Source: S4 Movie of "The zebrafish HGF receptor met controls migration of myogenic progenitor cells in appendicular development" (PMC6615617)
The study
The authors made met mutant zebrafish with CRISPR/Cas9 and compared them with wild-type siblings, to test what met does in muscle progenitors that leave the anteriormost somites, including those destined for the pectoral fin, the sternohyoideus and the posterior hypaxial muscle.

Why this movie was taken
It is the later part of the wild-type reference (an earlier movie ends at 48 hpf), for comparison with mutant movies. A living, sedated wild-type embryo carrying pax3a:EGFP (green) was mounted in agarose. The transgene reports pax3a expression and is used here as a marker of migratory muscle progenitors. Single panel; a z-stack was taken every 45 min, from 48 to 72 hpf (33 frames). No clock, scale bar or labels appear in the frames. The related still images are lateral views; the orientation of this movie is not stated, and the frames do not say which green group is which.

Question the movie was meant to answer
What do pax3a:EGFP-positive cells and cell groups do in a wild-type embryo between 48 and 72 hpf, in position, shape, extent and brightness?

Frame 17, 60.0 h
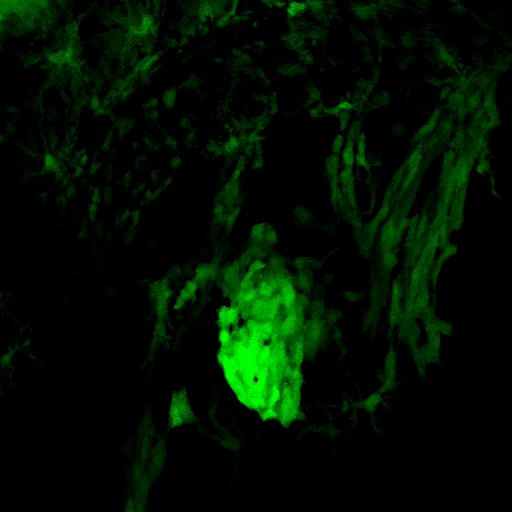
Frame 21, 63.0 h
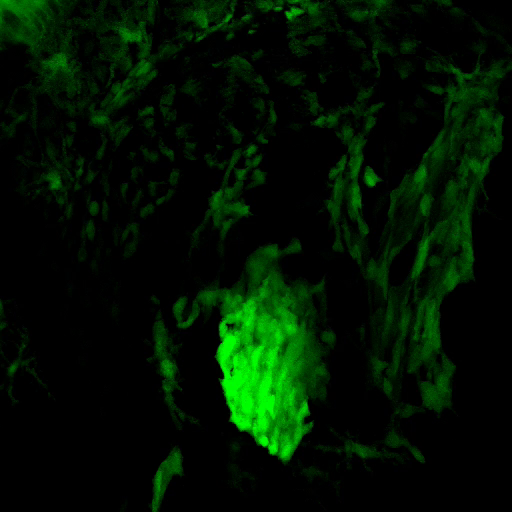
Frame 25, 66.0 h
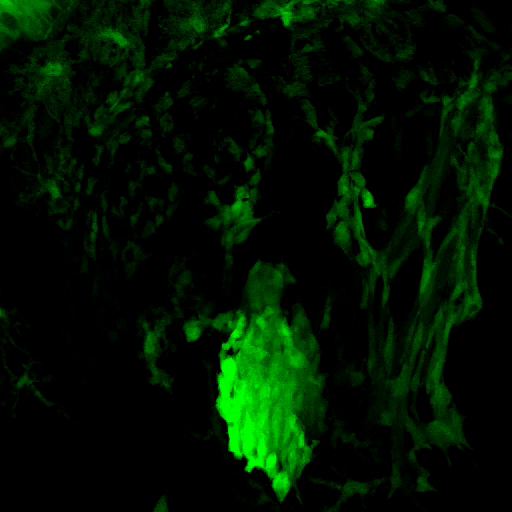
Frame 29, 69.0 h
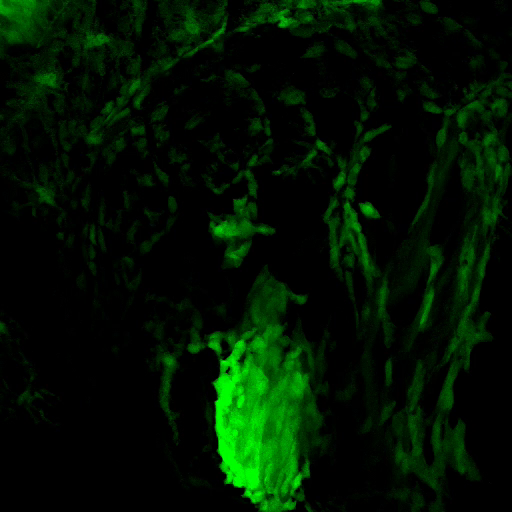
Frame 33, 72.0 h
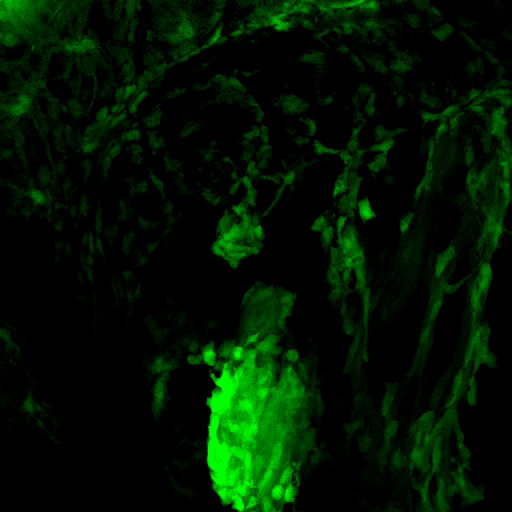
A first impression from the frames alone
A loose file of pax3a:EGFP cells condenses into a compact, separate cluster. Seen: dispersed cells at about 60 to 63 h gather into an irregular clump by 64.5 to 67.5 h and a compact, lobed body by 70.5 to 72 h. A thin chain of cells still links it to the tissue above, and a gap keeps it apart from the fin mass. Known: pax3a is expressed in both muscle progenitors and neural crest. Inference: this may be a late, small condensation such as a shoulder-girdle muscle, ganglion or other crest-derived structure, fed along the chain. The background names no such group, so a mutant comparison could overlook it.

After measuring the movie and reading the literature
A loose cell file becomes a compact cluster
In the one wild-type zebrafish embryo filmed from 48 to 72 hours, a loose line of pax3a-reporter cells between trunk and fin loses its contact with the fin base after about 60 hours and becomes a brighter clump; a smaller clump that does not brighten forms at a matching place in the one met mutant filmed.

Untested first: what the clump is, where its cells come from and how deep it lies cannot be decided from projected frames of one wild-type embryo.

Seen in that embryo (1 of 1): a loose file of pax3a:EGFP cells reaches the antero-dorsal fin base at 55-60 h. From about 61 h its lower end thins and lets go. By 66-72 h there is a lobed clump hanging by a chain, with a dark gap below. The share of bright pixels in one piece rises from 0.35-0.57 (frames 15-20) to 0.90 or more in 6 of 7 frames after 67 h. Its local peak rises from 81 to 151 while the hypaxial box goes from 51 to 58, the neighbouring file from 51 to 67, and dim somite cells do not brighten.

Some measurements do not favour simple condensation. The group's radius does not shrink and its solidity does not rise; its area grows about threefold. Cells added, cells brightening and overlap in depth cannot be told apart. The gap may open largely because the bright fin mass shifts about 77 px while the trunk shifts about 23.

The one met mutant filmed over these hours has a smaller clump at the matching place, clearest after 69 h. That argues against chance overlap in one embryo. But it dims late (local peak 96 to 70), so brightening does not repeat, and with unknown scale and gain no effect of met is claimed.

The simplest reading, about 45%, is inference: residual migratory muscle progenitors of an anterior somite stay on the trunk side as the fin moves away. Support is the file in contact with the fin base, a faint earlier bridge and a similar file one position behind. Progenitors from these somites are known to supply the oesophagus, whose fibres appear below the anterior somites at 4 dpf in both genotypes. The main rival, about 25%, is crest-derived glia or a ganglion on the fin nerves, which converge where the file lands. The first reader's 'fed along the chain' is not shown, as no cell was tracked.

In the passages and figures opened (3-6, S1 Fig), the source names only sternohyoideus, fin bud and posterior hypaxial muscle for pax3a:EGFP, and its still images stop at 48 hpf. What is left as new is a description of the clump, not its identity. The primary zebrafish oesophageal muscle report was not reachable. Deciding test: the z-stacks, then myosin, sox10 and neuronal staining at 72 hpf in several siblings and mutants.

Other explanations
1. Crest-derived glia or a ganglion on the fin nerves, about 25%. For: fin nerves 1-3 meet at the dorsal anterior edge of the fin, about where the file lands; the stellate cell above looks like a crest or pigment cell. Against: the clump ends short of the fin; only about 2 Schwann cells were counted at the mature plexus. Untested: sox10 and axon labels.

2. Oesophageal striated muscle specifically, about 15%, counted inside the best explanation. For: the paper lists the oesophagus as a target of these progenitors, and Fig 4G shows oesophageal fibres below the anterior somites at 4 dpf in both genotypes. Against: those fibres are long and oblique, the clump is rounded, depth is unknown, and the posterior neighbouring file fits their shape as well.

3. Other local structures (thymus-associated mesenchyme, pigment-cell cluster, non-somitic shoulder muscle), about 15%. Position only; not separable here.

4. Overlap in projection or change of view, about 15%. For: projected view; embryo and fin move; radius and solidity do not show shrinkage. Against: a visible file changes gradually into a clump, it brightens more than its neighbours, and a clump is present in a second embryo.

5. Display gain, bleaching or saturation as the whole cause: rejected by reference boxes.

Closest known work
Nearest opened: PMC6615617, same movies. Anteriormost somites supply oesophagus, sternohyoideus, fin and posterior hypaxial muscle, and oesophageal fibres are present at 4 dpf in both genotypes. Left as new: only the description of a separate clump between trunk and fin at about 64-72 hpf, in one wild-type and one mutant embryo.
PMC10464982 (opened, passages): fin nerves 1-3 converge at a dorsal plexus with Schwann cells at 5 dpf; similar geometry, different stage and marker, no rounded body short of the fin described in the passages read.
PMC6752947 (opened, passages): mouse oesophageal striated muscle, MET/HGF and migration, cardiopharyngeal origin; different animal.
PMC4841772, PMC6310459 (search only): cucullaris-type muscle origin in other vertebrates.
The primary zebrafish report on oesophageal and sternohyal progenitors (recalled; possibly reference 31) was not returned by searches and not read; it could already contain this group.

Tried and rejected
- Global gain drift: rejected with hypaxial, neighbouring-file and dim-somite boxes.
- Repeated frames: none.
- Fixed low threshold merged clump, chain, stellate cell and sometimes fin; replaced by a bounded corridor and half-maximum measure. The corridor's lower limit was set by eye, so frames 13-16 are not used for the fold change.
- Shrinkage as evidence of condensation: failed, because radius of gyration and solidity do not support it. The claim rests on the view, largest-piece share and brightness.
- Cell counting and tracking: not attempted; cells overlap in projection.
- Genotype effect: not claimed. Fixed threshold 45 gave 321 px, half-maximum 422 px; scale and gain unverified.
- Ring as otic vesicle: dropped on position.

